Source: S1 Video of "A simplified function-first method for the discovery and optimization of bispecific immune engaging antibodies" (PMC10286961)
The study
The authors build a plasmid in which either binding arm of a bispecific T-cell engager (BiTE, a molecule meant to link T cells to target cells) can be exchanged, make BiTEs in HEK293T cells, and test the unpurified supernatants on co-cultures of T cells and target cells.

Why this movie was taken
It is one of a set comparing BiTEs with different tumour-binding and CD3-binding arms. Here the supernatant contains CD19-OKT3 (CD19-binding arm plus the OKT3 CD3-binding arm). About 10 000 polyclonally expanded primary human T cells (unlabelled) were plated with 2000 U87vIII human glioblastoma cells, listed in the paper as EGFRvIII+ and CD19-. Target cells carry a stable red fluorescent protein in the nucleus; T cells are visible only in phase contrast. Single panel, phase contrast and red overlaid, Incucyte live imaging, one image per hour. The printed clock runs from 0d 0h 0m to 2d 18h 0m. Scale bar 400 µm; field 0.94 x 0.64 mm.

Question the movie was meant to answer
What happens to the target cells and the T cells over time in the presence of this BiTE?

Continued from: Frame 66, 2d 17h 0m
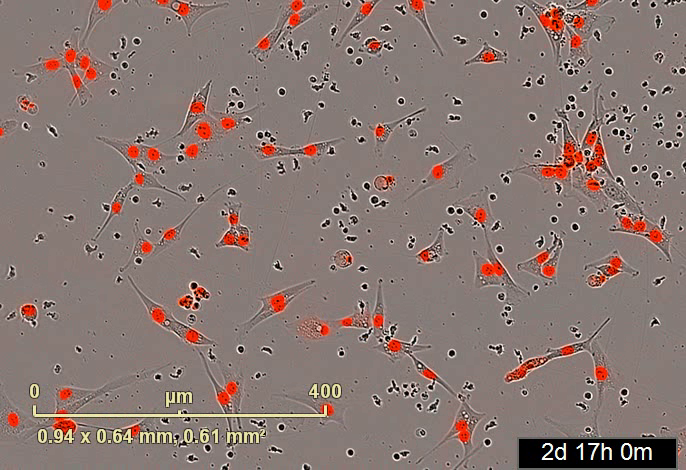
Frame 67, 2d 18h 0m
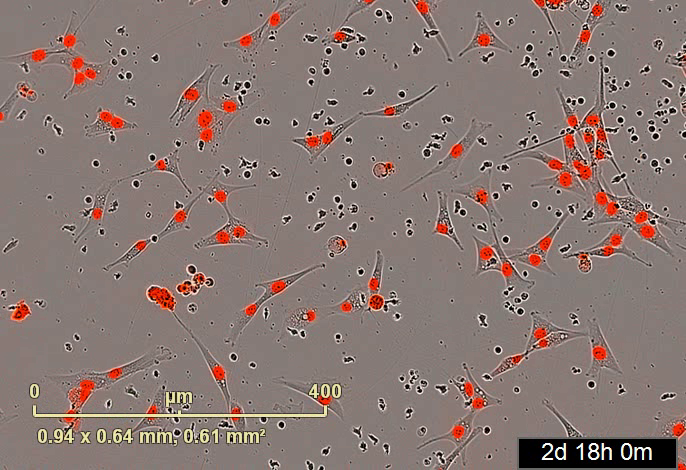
The tumour cells end the recording still cycling. The lower-right elongated body has been replaced by two spread or spindle-shaped cells beside its neighbour, giving three separate nuclei and supporting completed division. The three small cells left of centre have flattened and extended processes, so their recovery from mitosis also holds up. Near the lower centre a spread cell has probably rounded within the hour into a reporter-filled sphere, with a few T cells against it.

The touching pair at the lower left has apparently collapsed into a densely blebbed, two-lobed, reporter-filled mass. Mitosis, contraction of both cells and death all remain possible, with no later frame to decide. The two blebbed bodies beside it have not respread in the three hours since they appeared, so death there is likely.

A little over seventy tumour cells now look viable, about twice the roughly three dozen at the start, though migration contributes. T cells are still scattered without large clusters, as expected if CD19-OKT3 needs CD19 to concentrate CD3, although a BiTE-free control would be needed to exclude weaker killing.

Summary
U87vIII glioblastoma cells share medium with T cells and a BiTE whose OKT3 arm can bind CD3 but whose CD19 arm should find no target on the tumour cells. Without antigen to concentrate BiTE on the tumour surface, CD3 should be cross-linked poorly and cytolytic synapses should rarely form. In another bispecific format, monovalent CD3 binding activated T cells conditionally, when the tumour antigen was also bound (PMC5777973).

At 0 h roughly three dozen tumour cells were attached among scattered T cells. By 9 h most were elongating and crawling, while a few died without T-cell cuffs. Viable cells numbered just under thirty at 18 h. Divisions were clear by 27 h: cells withdrew their processes, rounded, filled with nuclear reporter as the envelope broke down, then split and respread, often within two to three hours. Viable cells reached just over forty at 43 h, about fifty at 48 h, about 65 by 62 h and a little over seventy at 66 h, roughly double the start, with migration contributing. T cells touched tumour cells repeatedly and briefly cuffed a few, but formed no large activation clusters. Occasional deaths continued.

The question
With CD19-OKT3, most tumour cells survive, crawl and divide, while T cells stay single or in small groups. The 0 h, 43 h and 66 h frames show this best: intact nuclei increase and no widespread killing appears. Contact was not generally lethal, since a cell cuffed by T cells at 43 h had divided by 47 h.

The movie clearly answers what happens overall, but only partly why. Companion recordings help. With the EGFRvIII-binding F269-OKT3, T cells destroyed most U87vIII cells by 18 h and nearly all by 43 h, so expanded T cells can kill these targets through the same CD3 arm. With CD19-1E2, U87vIII cells grew much as here. With CD19-OKT3 and Raji cells, T cells collected around target clumps, although fluorescent clumps persisted, so engagement is clearer there than killing. Together these fit a need for matching antigen, rather than inactive BiTE or unresponsive T cells, if the cells and supernatants were equivalent. A BiTE-free control is still needed. Rare killing, partial T-cell activation and slowed tumour growth cannot be excluded.

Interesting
1. Two tumour cell bodies left of the lower centre stayed blebbed from 63 to 66 h, after a cell rounded and split. This could be death during or after mitosis, or T-cell killing of a rounded cell. Death is likely and its cause uncertain. Imaging every few minutes with chromatin and caspase-3/7 reporters, with and without T cells, would help.

2. Tumour corpses persist and keep fluorescing; one above centre, from a cell that broke up by about 2 h, stays in place until 66 h. Clearance is slow, so total fluorescence could understate death, while a few live, dividing cells with almost no reporter would be missed by it. I am confident of persistence, less of the net bias. A membrane-impermeant death dye would test it. Another corpse travelled with live cells; membrane labels could separate adhesion from engulfment.

3. Tumour cells formed end-to-end chains by 43 h and a dense group at the right by 66 h. Contact guidance, adhesion or local division could explain this. The grouping is clear, the mechanism a guess. Lineage tracking, N-cadherin blockade and T-cell-free cultures would distinguish these.

